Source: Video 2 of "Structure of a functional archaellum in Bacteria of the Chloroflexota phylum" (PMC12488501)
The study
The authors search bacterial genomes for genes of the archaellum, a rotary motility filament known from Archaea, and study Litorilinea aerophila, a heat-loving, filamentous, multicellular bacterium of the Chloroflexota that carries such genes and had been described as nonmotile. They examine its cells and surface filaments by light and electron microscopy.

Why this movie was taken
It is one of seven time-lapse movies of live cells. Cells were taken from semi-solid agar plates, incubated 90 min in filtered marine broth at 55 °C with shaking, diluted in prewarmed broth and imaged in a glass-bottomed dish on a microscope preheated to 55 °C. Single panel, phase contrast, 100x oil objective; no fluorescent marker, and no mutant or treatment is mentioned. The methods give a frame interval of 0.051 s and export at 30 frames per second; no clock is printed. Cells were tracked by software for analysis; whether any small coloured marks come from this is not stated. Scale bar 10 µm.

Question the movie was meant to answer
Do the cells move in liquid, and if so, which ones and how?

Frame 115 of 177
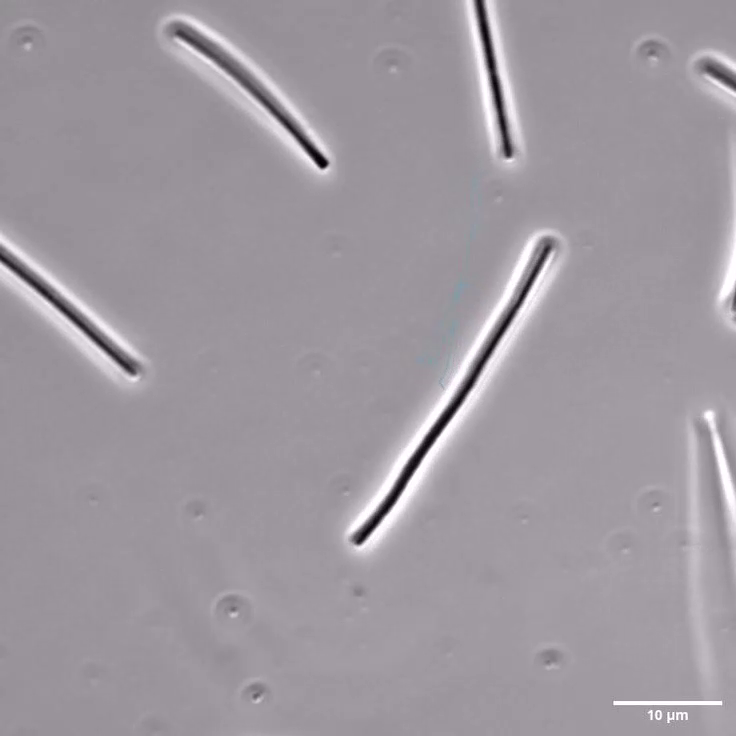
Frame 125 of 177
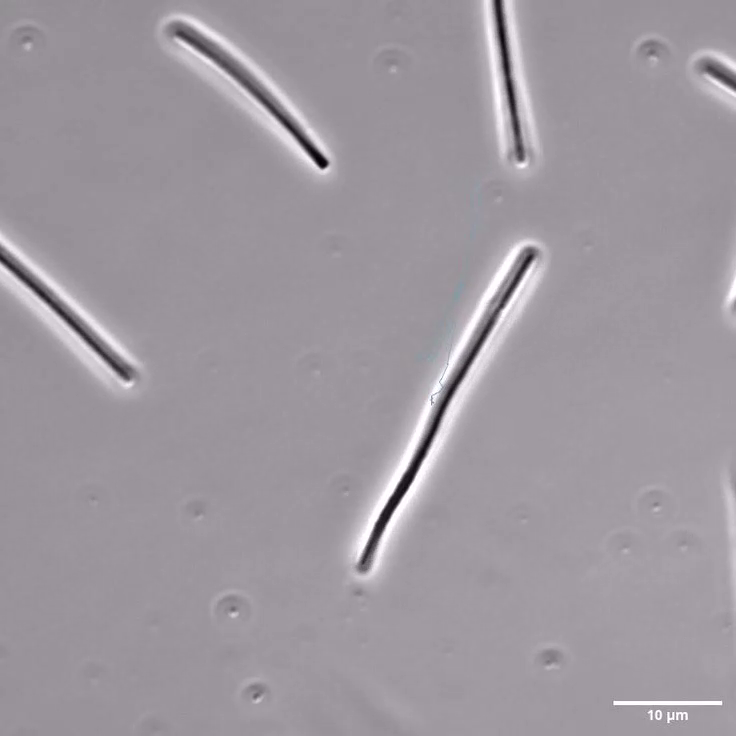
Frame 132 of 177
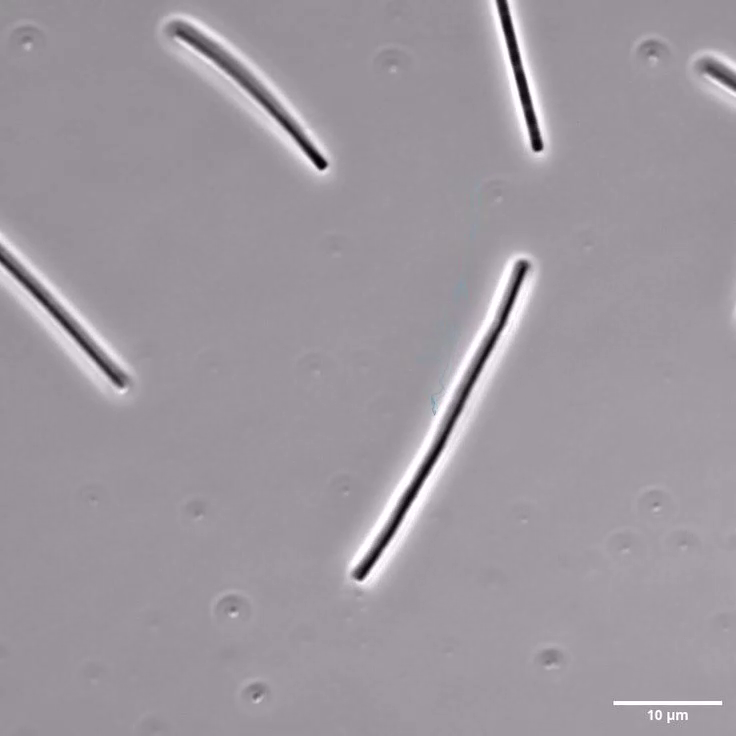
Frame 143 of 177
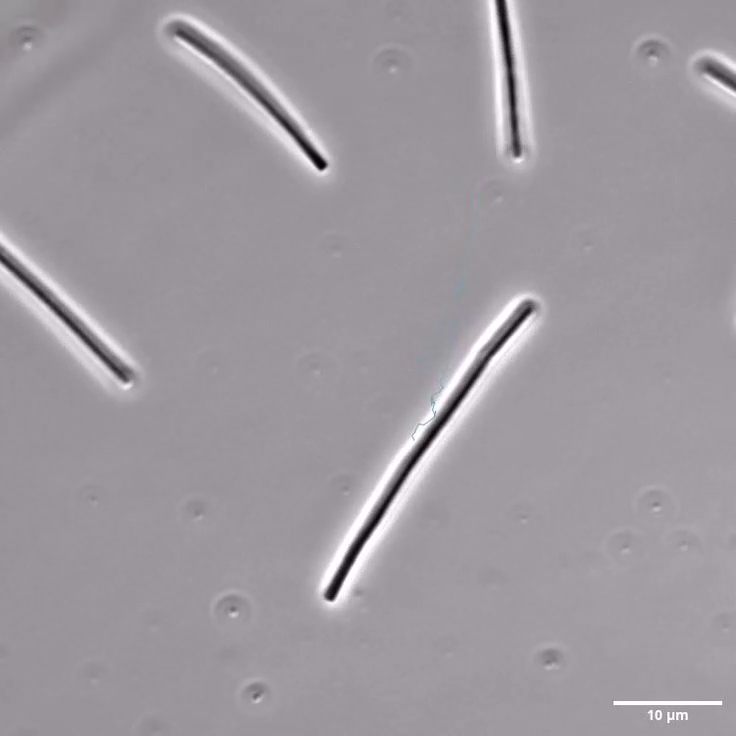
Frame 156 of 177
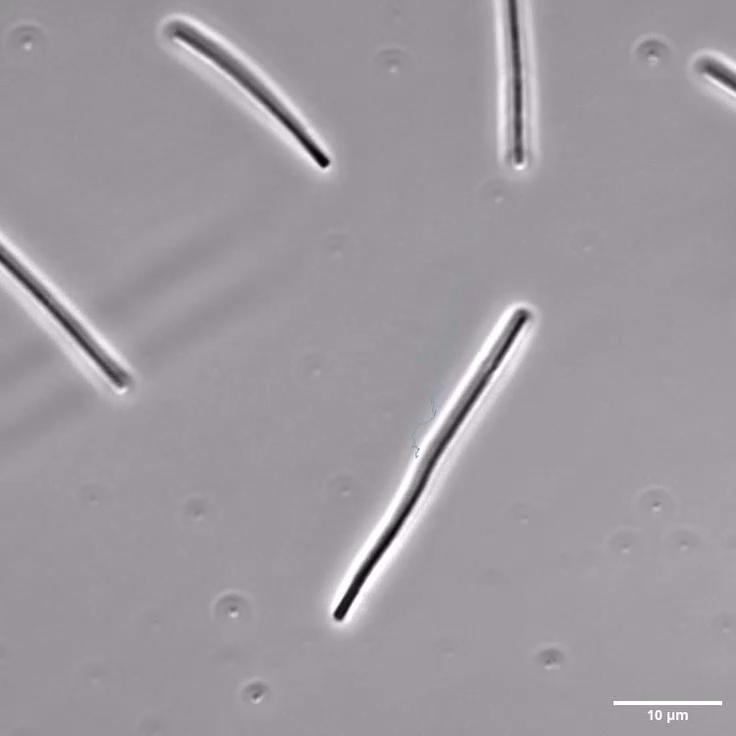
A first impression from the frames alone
The first rolling pause coincides with the leading tip reaching a stuck particle, then swinging aside. Seen: a small fixed particle lies in the path. The leading tip comes within about 1-2 µm of it near frames 126-132, where the notes report the first freeze of rolling (about 129-133). By frames 141-146 the tip has shifted roughly 2-3 µm to one side, with the particle left beside it, and later it swings part of the way back. Inference: the body may have snagged on or bumped the particle, stopping both roll and travel, then slid off. A mechanical block would explain the pause without a motor stop or switch. It would also mean that the filament swims very close to the glass, since the particle looks stuck there. Rolling of a bent tip also swings it sideways, so coincidence is possible.

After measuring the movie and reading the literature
Rolling filament pauses near a speck, cause open
A bacterial filament that rolls as it swims stopped for about a tenth of a second with its tip near a fixed speck, then rolled on over the speck; three of its six pauses were near that speck and three far away, so a snag is neither shown nor ruled out.

The central Litorilinea filament, about 33 µm long, is slightly bent, so its outline cycles as it rolls. Following the midline through all 177 frames gives 24 turns at 2.7 turns per second, about 52° per frame.

What cannot be tested comes first. One focal plane does not show whether filament and speck are at the same height, the archaellum is invisible, and there is one filament and one speck.

What is seen: between frames 130 and 133 rolling stops (steps -12, -8, +5°), with the tip 0.9-1.5 µm from the speck's centre. A neighbour moves on, so this is not a repeated frame. Travel stalls too for two steps: the tip moves -0.20 then +0.01 µm, after +0.45 and before +0.43. The first reader's joint stop is therefore real, lasting about 0.1-0.15 s. It is not the first one: frames 5-7 freeze with the speck 24 µm away.

The sequence fits a simple block poorly. Roll and travel resume at frame 134 towards the speck, and the tip image then covers it while still rolling. The speck stays within about 0.07 µm of its place. The later sideways swing, 1.45 µm, is matched in 24% of comparable windows, although the heading change is in the top 4%. In frames 164-172 the body edge lies within 0.4 µm of the speck and all nine steps roll at 33-68°.

Other measurements point towards contact. Three of six pauses lie within 1.5 µm of the speck, and two of three if only multi-step freezes count. Slow steps make up 7 of 39 near it and 4 of 137 away; roll is 41.5 against 52.4° per frame (p = 0.011) and speed 1.72 against 3.50 µm/s (p = 0.023). Those near frames are one late stretch, so time and proximity cannot be separated, and the p values are optimistic. Directly after the pause, in frames 134-150, roll is normal (53.3°).

In Video 4, a filament pauses three times with no listed speck closer than 2.9 µm. In Video 3 one stops for over a second beside another filament. Three other movies gave no usable roll phase.

The paper reports rotation and occasional switching; the text passages, Fig. 4, supplementary captions and Reporting Summary searched show no pauses. Interrupted archaellum-driven rotation, possibly from glass collisions, is known in Halobacterium.

Judgement: the pause is real. A pause unrelated to the speck is likelier (about 65%) than contact with it (about 30%), but the cause is untested.

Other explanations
1. Contact with the speck by body or invisible archaellum (about 30%). For: roll and travel stop together at a 0.9-1.3 µm gap; heading then turns 8.7°; roll and speed are lower near the speck. Against: both resume at 134 straight towards the speck (tip +0.43 µm) before the swing; later overlap does not consistently stop rolling; speck unmoved; pauses elsewhere.
2. Contact of the bent body with glass, independent of the speck (within the 65%). For: pauses may prefer the bend lying in the image plane (6 episodes, p = 0.02; 5 episodes, p = 0.05). Against: gone with 10 looser episodes (p = 0.92); height unknown.
3. Motor pause or switch (within the 65%). For: pauses far from specks; axial motion is backward in 3 of 6 pauses, within step noise. Against: no sustained roll reversal; motor not visible.
4. Timing artefact (<5%): excluded for 131-133 by the moving neighbour; less firmly for 161-163, when other regions also change little.

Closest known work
Nearest opened: PMC6534597, Halobacterium archaella under load. It reports smooth rotation without pauses or saw-tooth rotation with steps in tethered cells, and uneven rotation of beads over 1 µm 'perhaps due to intermittent collisions with the glass surface'. Same: interrupted rotation of an archaellum-driven load. What is left as new: the case of one free-swimming multicellular bacterium whose whole-body roll pauses; no new mechanism.
PMC12488501 (opened): same movie; body rotation, pauses not mentioned in passages read.
PMC5155295 (opened): Pseudomonas pauses near glass and host cells, pili-linked on cells; translation, flagella.
PMC4354980 (opened): sperm with sparse rolling and transient attachment; eukaryotic flagellum.
PMC13319060 (opened): follow-up on this bacterium's envelope; no roll pauses in passages returned.
Kinosita 2016 (archaellum steps), cited there, not opened.

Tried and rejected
Repeated frames: rejected for 131-133. First fit of the speck after the encounter was spoiled by the cell's halo; refitted with local background removed, unmoved at 139-142; frames 176-177 still affected by the halo. My first draft said travel did not clearly stop and that the tip fell back 0.4 µm; per-step axial values show a two-step stall and a 0.20 µm setback. Automatic speck lists gave 78-95 detections per movie including marks and noise. Video 1 bend too small (<0.5 px rms) and Videos 5, 7 unclear for roll phase. Preferred roll angle for pausing: not robust to threshold.

